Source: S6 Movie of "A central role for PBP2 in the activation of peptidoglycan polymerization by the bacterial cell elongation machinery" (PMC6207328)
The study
The authors study the Rod system of Escherichia coli, the protein machinery that builds cell wall during elongation. It includes the actin-like protein MreB, the glycan polymerase RodA and the crosslinking enzyme PBP2. They compare cells with normal PBP2 and cells with a single amino acid change in PBP2, L61R.

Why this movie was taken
It is the PBP2(L61R) half of a pair; S5 Movie shows wild-type cells. Living cells (strain JAB576) make MreB fused internally to mNeonGreen from the native locus (green). In the matching still figure, the green signal is laid over a contrast-adjusted phase-contrast image; the white cell outlines here are probably the same. Imaging is SIM-TIRF, a super-resolution method that lights only a thin layer (about 200 nm for TIRF) next to the coverslip, so only the near side of each cell is seen. Single panel, 37°C, 61 frames, 1 s apart according to the methods, so about 1 min. No clock or scale bar is visible.

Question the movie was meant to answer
What do MreB structures look like at the surface of PBP2(L61R) cells, and how, if at all, do they behave over time?

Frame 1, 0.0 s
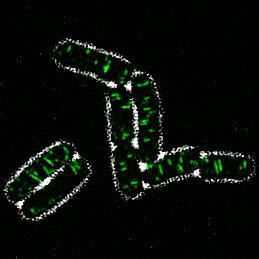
These are rod-shaped *E. coli* whose side walls are built by the Rod system. MreB polymerizes into filaments on the inner face of the cytoplasmic membrane. RodA and PBP2, in the membrane, polymerize glycan strands and crosslink them into the existing wall. In earlier work, MreB filaments align with the direction of greatest membrane curvature and travel around the circumference, pulled along by wall synthesis rather than by treadmilling. Persistent circumferential motion would therefore report active synthesis. The movie asks whether MreB carrying mNeonGreen still assembles and moves this way when PBP2 has the L61R change.

At this moment MreB is assembled into many separate structures, from spots to short bars, rather than one continuous helix. Most of the elongated ones lie across the long axis in cells pointing in different directions, as expected if each follows its own cell's curvature. They are scattered along the cylinders and sparser near several poles, though one cell of the lone pair has a nearly empty stretch. Only the membrane near the coverslip is lit, so a bar may be part of a longer filament curving out of view. The cells remain rods, so the mutant PBP2 supports elongation. One frame cannot show whether MreB is moving, or whether filament abundance differs from wild type.

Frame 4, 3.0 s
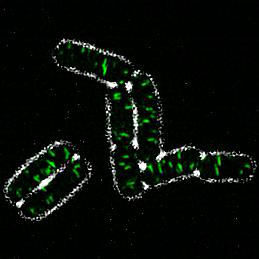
MreB is moving around the circumference, and its structures largely keep their positions along the cell length. In the outermost cell of the branched group, two bars that lay side by side have slid apart, one toward each flank, by 3 s. In the adjoining cell, an elongated structure resolves into two pieces, one near the flank, probably two filaments moving in opposite directions. In the shorter upright cell, several bars shift toward the outer flank by roughly an eighth to a quarter of a cell width, while another barely moves. In the longer upright cell, bars nearer the lower pole go both ways. Opposite motions within one cell argue against stage drift or cell rolling.

This fits filaments carried by Rod complexes that are inserting glycan in either direction, so PBP2(L61R) probably supports active synthesis, although 3 s cannot show that the motion persists. In the lone pair, a structure brightens in the nearly empty stretch, so that gap was not fixed. A filament could have moved into the illuminated layer or assembled there.

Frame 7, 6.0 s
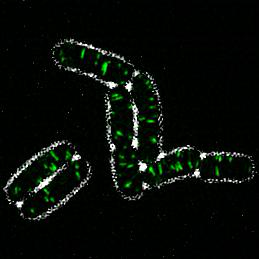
MreB's circumferential motion continues through 6 s, in small steps that keep the same direction, as expected for filaments carried by active Rod complexes and unlike back-and-forth jitter. In the lower half of the longer upright cell, neighbouring bars drift steadily apart, one toward each flank, by roughly a tenth of a cell width. Its neighbour's bars mostly travel toward the outer flank. Because adjacent structures in one cell diverge, drift or rolling cannot explain all the motion.

Filaments also exchange between the lit face and the rest of the circumference. In the upper tilted cell, a short structure at the flank becomes a longer bar reaching inward, probably a filament sliding into view, though growth would look similar. In the outermost branched cell, the bar that went to the flank shortens there, while spots near its pole disappear, by leaving the lit layer or disassembling. PBP2(L61R) therefore looks compatible with sustained synthesis, but this interval gives no comparison with wild type.

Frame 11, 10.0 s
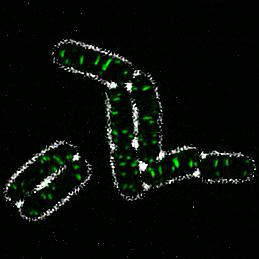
Rod complexes are still driving MreB around the circumference, and individual filaments can now be followed as they cross the lit face. In the shorter, outer upright cell, one bar reaches in from the inner flank, its centre moving about a tenth of a cell width in 4 s, while the bar ahead covers about a fifth in 3 s, nears the outer flank and fades, probably because it curves out of the illuminated layer. Nearer the upper pole of that cell, another bar lengthens inward from the outer flank, the opposite direction. In the upper tilted cell, neighbouring bars also travel in opposite directions, one by about a quarter of a cell width.

In the longer, inner upright cell, one spot separates into two that move to opposite sides, so it probably contained two overlapping filaments, each carried by its own synthesis complex. Elsewhere, a cluster in the inner branched cell resolves into one bright bar, which could be overlap or bundling. The steady tracks strengthen the case for active synthesis with PBP2(L61R), though not for faster or slower motion than wild type.

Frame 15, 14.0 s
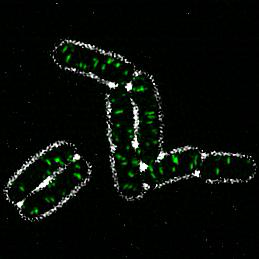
Rod complexes keep hauling MreB around the circumference in both directions, and neighbouring filaments now pass each other. In the inner upright cell, one bar emerges from the outer flank and lengthens toward the midline, while the bar nearer the upper pole withdraws to that flank and dwindles to a spot. In its neighbour, a bar near the upper pole crosses steadily to the inner flank, where it meets a structure already there. At mid-cell, one bar advances outward as another slides inward from the outer flank, until they lie side by side. In the outermost branched cell, one bar crosses the midline by about a third of a cell width in 4 s, among the fastest passages so far, while its neighbour scarcely leaves the opposite flank.

In the upper tilted cell, the longest bar stretches, then separates into two pieces. These were probably overlapping filaments pulled apart by separate synthesis complexes, although breakage is possible. Such independent movement suggests that direction is set complex by complex, and that PBP2(L61R) supports synthesis in many of them.

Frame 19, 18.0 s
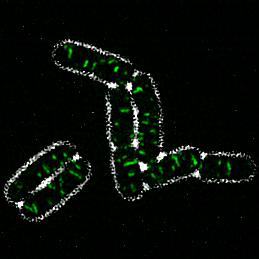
Rod complexes keep carrying MreB at a steady pace, and one filament now separates sliding from growth. In the inner upright cell, the bar that emerged from the outer flank crosses toward the midline by about a fifth of a cell width in 4 s, with little change in length. Its earlier lengthening was therefore probably entry into the illuminated layer. In the outermost branched cell, a bar likewise reaches inward from one flank and looks longer, probably still entering.

Filaments also meet. Near the lower pole of the inner upright cell, separate structures join within about 2 s into one bar spanning nearly half the cell width, and it persists. They probably align or overlap, since the merger is faster than the steady travel, though a filament arriving from below is possible. In the neighbouring cell, two structures near the upper pole converge into a compact cluster, while the side-by-side mid-cell pair separates. Sustained, bidirectional travel again fits active synthesis with PBP2(L61R).

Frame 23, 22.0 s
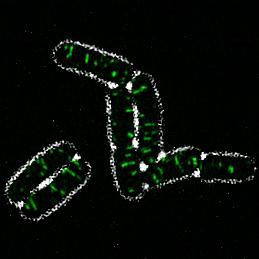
Individual Rod complexes keep their direction long enough to carry one MreB filament across most of the lit face. In the inner upright cell, the bar that entered from the outer flank advances another fifth of a cell width in 4 s and reaches the opposite flank, shortening there as it probably curves out of view. A faint spot just below stays on the outer side and shows no sustained crossing, so it may lack active synthesis. In the outer upright cell, neighbouring bars again diverge, several moving outward while one returns to the shared flank; the upper tilted cell also has bars going both ways.

Associations between filaments vary in stability. The long bar near the inner upright cell's lower pole drifts toward the outer flank at nearly constant length; a gap at its middle at 22 s hints at two parts but is too brief to show separation. The compact cluster near the neighbour's upper pole lengthens toward its outer flank, probably as overlapping filaments slide apart. In the outermost cell, however, a bar contracts to a compact spot near the midline, where exit from the lit layer is unlikely; partial disassembly or overlap could explain it.

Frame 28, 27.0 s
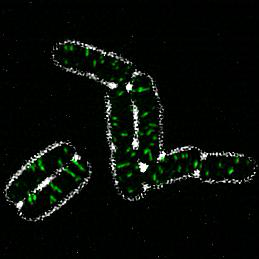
Rod complexes still haul MreB in both directions, and the inner upright cell shows a filament's passage ending as another begins. The bar that reached its far flank fades by about 25 s, as expected if it curves out of the lit layer. Farther toward the lower pole, a spot stretches into a short bar and advances the opposite way, about a fifth of a cell width in 5 s.

The long bar near that cell's lower pole keeps moving toward the outer flank with little change in length. Gaps within it come and go without the parts separating, so it probably is one stable filament or bundle travelling together. In the lone pair, two in-line structures likewise join into one bar by 25 s and stay joined.

Not everything travels: the outermost cell's compact spot remains near the midline, and faint spots at the inner upright cell's outer flank barely move. These may lack active synthesis, but most structures move, consistent with PBP2(L61R) sustaining it.

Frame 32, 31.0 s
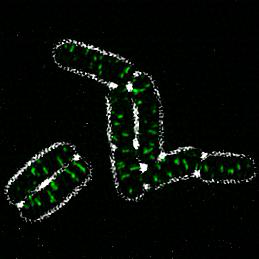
Rod complexes keep carrying MreB around the circumference, but neighbouring filaments in one cell do not all travel together, and one turns round. In the inner upright cell, two spots start level at the outer flank. The upper one advances steadily inward by about a quarter of a cell width in 4 s, while the lower one moves by less than a tenth. Just below them, the short bar heading for the outer flank stops at about 29 s and comes back at unchanged length, with no second structure in its path. Loss of one synthesis complex and engagement of an opposing one could explain this. In the upper cell of the lone pair, a mid-cell bar parts: one piece travels about a sixth of a cell width toward the partner cell, the other goes to the far flank.

The long bar near the inner upright cell's lower pole shortens against the outer flank, probably curving out of view, as a second bar enters beside it from the inner flank and lengthens toward the midline. It is more likely a newcomer than a piece of the first, since it appears at the far edge.

The outermost cell's compact spot still holds its place while another moves in from the flank, so PBP2(L61R) does not keep every MreB structure in motion.

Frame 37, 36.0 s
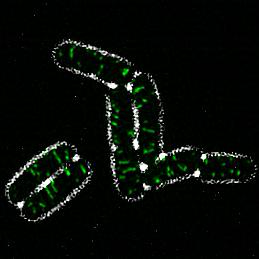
Rod complexes keep carrying MreB in both directions, and a second structure now reverses. In the inner upright cell, the spot that had advanced from the outer flank holds still until about 33 s, then slips back by roughly a sixth of a cell width. The slow spot below it also returns, by about a tenth, to the flank by 33 s and stays there. Meanwhile the bar that turned at about 29 s continues its return, travelling about a quarter of a cell width toward the inner flank, so drift or rolling cannot explain the retreats. A filament may lose one synthesis complex and engage another pulling the other way, although replacement of a spot by a second filament is possible.

Near that cell's lower pole, the second bar lengthens and advances toward the outer flank, while the bar above it emerges from that flank and shifts inward, so the two slide past each other.

In the outermost cell, the compact spot moves little while its neighbour nearer the free pole shifts clearly toward one flank. Pauses and reversals thus occur alongside ongoing synthesis-like motion with PBP2(L61R).

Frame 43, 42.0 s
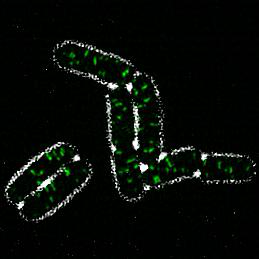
Rod complexes keep carrying neighbouring MreB filaments past one another. Near the inner upright cell's lower pole, one bar advances about a quarter of a cell width toward the inner flank, while the bar below it slides to the outer flank and dims. In the outer upright cell, the long mid-cell bar travels toward the inner flank, shortening until it is barely visible by 42 s, probably as it curves out of the lit layer; another bar appears nearer the opposite flank.

The upper spot's retreat at 33–36 s looks short-lived: it appears to move inward again after about 38 s, though identity is uncertain among close neighbours. Brief disengagement from synthesis, followed by re-engagement, could explain this. The slow spot below it fades without crossing the cell, so it may have disassembled or left at the flank.

In the lower cell of the lone pair, a bar near one pole shrinks in place to a spot over about 5 s and is gone by 42 s. It lies near the midline, where sliding out of the lit layer is unlikely, so it probably disassembled, with some bleaching possible. Sustained crossings still fit active synthesis with PBP2(L61R).

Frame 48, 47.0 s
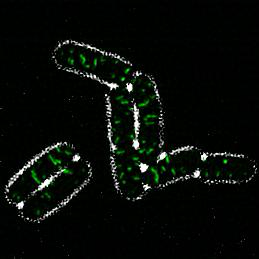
Rod complexes are still moving MreB around the circumference, and filaments repeatedly join and separate as their paths cross. In the upper tilted cell, the bar nearest the upright pair stretches across the axis until about 45 s, then splits into two pieces that remain apart at 47 s, as expected if overlapping filaments are pulled in opposite directions, although breakage is possible. In the inner branched cell, a compact spot steadily draws out into a bar spanning nearly half the cell width, probably by similar sliding, though polymerization is possible.

The reverse occurs in the upper cell of the lone pair, where two structures on opposite sides of the lit face close the gap between them and form one long transverse bar by about 46 s.

Two parallel bars at mid-cell in the shorter upright cell reach inward from the same flank together. Neighbours can therefore share a direction, perhaps by chance, or because they are linked. Such continuing motion again fits active synthesis with PBP2(L61R).

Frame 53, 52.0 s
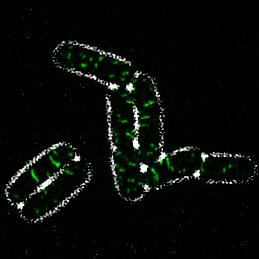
Rod complexes keep hauling neighbouring MreB filaments along separate tracks. In the shorter upright cell, the two parallel mid-cell bars travel together toward the flank shared with the longer cell, covering about a fifth of a cell width in 5 s and shortening little until they near it. The bar nearer the upper pole moves the opposite way, so the pair's shared direction is not drift. They may be linked or simply agree by chance. In the longer cell, two bars cross at a similar pace, and in the lower cell of the lone pair a structure slides toward its partner and fades, probably leaving the lit layer.

Not every long filament travels: in the upper cell of the lone pair, the mid-cell bar keeps its outer end in place while its partner-side end draws back after about 50 s, so it shortens rather than crosses. It may lack active synthesis or be overlapping filaments pulled both ways. In the upper tilted cell, the two split pieces draw slightly closer, seem to touch at about 51 s, and are two again at 52 s, one of them dimmer. PBP2(L61R) still appears to sustain synthesis, with local pauses.

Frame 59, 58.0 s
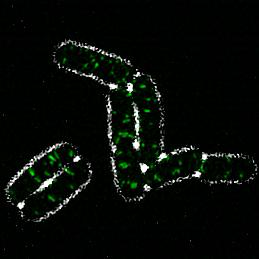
Rod complexes complete one set of crossings and begin others. In the shorter upright cell, the two parallel mid-cell bars shrink at the shared flank and fade after about 55 s, probably by curving out of the lit layer. Two other bars, nearer the upper pole, then advance the opposite way from that flank, each by about a sixth of a cell width in 3 s, so the earlier pair's shared direction was not a property of that cell.

In the longer upright cell, an oblique bar and a structure near the outer flank join by about 55 s into an arch spanning most of the lit width. It lasts until 57 s; end-to-end overlap explains it more simply than rapid polymerization, although its tilted arms show that alignment need not be perfectly circumferential.

By 58 s the arch's arm near the outer flank detaches, and the long mid-cell bar in the upper cell of the lone pair resolves into two pieces about a quarter of a cell width apart. Other structures are no blurrier than a few seconds before, so these look like real separations, most simply overlapping filaments pulled apart. The crossings still support active synthesis with PBP2(L61R).

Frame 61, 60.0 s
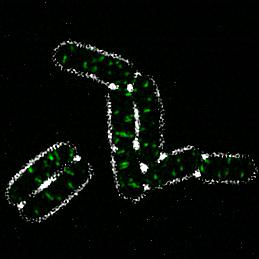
Rod complexes are still carrying MreB at the end of the movie, though not every filament keeps moving. In the upper cell of the lone pair, the two pieces of the mid-cell bar slide on toward opposite flanks and lie about half a cell width apart by 60 s, as expected of overlapping filaments hauled by separate complexes. In the shorter upright cell, the bar nearest the upper pole advances about another seventh of a cell width toward the outer flank and tilts, while one farther down that had been heading the same way stays put, a local pause rather than a general arrest.

In the longer cell, a nearly continuous transverse bar spans most of the lit width at 59 s, while the oblique arm of the former arch remains separate, so that join was temporary. Toward the lower pole, a compact blob begins to resolve into two parallel bars, probably neighbouring filaments that were blurred together.

Over the minute, MreB assembles and travels circumferentially in both directions with PBP2(L61R), consistent with active synthesis. The signal falls by about a quarter overall, probably mostly bleaching, so late dimming alone does not show filament loss. Whether more filaments form or move than in wild type needs the paired movie and quantification.

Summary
The Rod system builds the side wall of *E. coli*. MreB filaments lie under the membrane, while RodA makes glycan and PBP2 crosslinks it. In earlier work, wall synthesis pushes the filaments around the circumference, so directed motion is an indirect sign of synthesis. Here, PBP2(L61R) cells hold many separate MreB spots and bars, mostly lying across the long axis (0 s). By 3 s some neighbours move to opposite flanks, so drift or rolling cannot explain all the motion. From 14 to 22 s one filament that entered at a flank crosses most of the lit face of the inner (longer) upright cell at about a fifth of a cell width per 4 s, then fades at the far side by about 25 s, probably curving out of view. Crossings in both directions recur to 60 s. Some structures pause, and a few turn back (29–36 s). Others join and separate (45–60 s). Cell elongation is not evident in one minute.

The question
The movie answers clearly that MreB in PBP2(L61R) cells forms discrete spots and short bars, some spanning about half the lit width or more, scattered along the cylinder and mostly transverse (0, 27 and 47 s). It also shows that many travel around the circumference in both directions. Of 128 structures followed for at least six frames, the median drift is about 2% of a cell width per second around the cell, four to five times that along it; roughly 60% clearly move and a quarter hardly do. The full crossing above is therefore a fast example. Active wall synthesis is an inference from this motion. Filament length and fate are only partly resolved, because just one face is lit and the signal falls by about a quarter. Tracked the same way, wild-type MreB in S5 Movie moves at a similar speed and in a similar proportion. One field each cannot exclude a small difference, and filament number was not compared.

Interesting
1. One short bar in the inner upright cell went about a third of a cell width outward (22–29 s), turned within a second or two, and went back by at least as much (to 37 s). A spot above it slipped back at 33–36 s and seemed to resume. MreB may lose one synthesis complex and engage an opposing one. Confidence is moderate for the bar, which kept its length and had no neighbour in its path, and low for the spot, which a neighbour could have replaced. Sparse labelling with faster imaging, alongside single-molecule tracking of PBP2 or RodA, would test this.

2. Two parallel mid-cell bars travelled together from 47 s to about 55 s while a neighbour went the opposite way. Linked filaments could lay down adjacent glycan strands; chance agreement is also possible. The shared motion is fairly certain, the linkage is not. Measuring how direction agreement falls with distance, against randomized tracks, would test it.

3. Some structures barely moved, including the outermost cell's compact spot (22–36 s). A mid-cell bar in the lone pair also stayed in place for about 10 s, then parted into two pieces that slid toward opposite flanks (57–60 s), so some still structures may be filaments pulled both ways; others may lack active synthesis. I am confident they were nearly still, but not why. Two-colour imaging with PBP2 or RodA could show whether synthases are absent; blocking PBP2 with mecillinam should turn movers into such stationary structures if synthesis drives the motion.

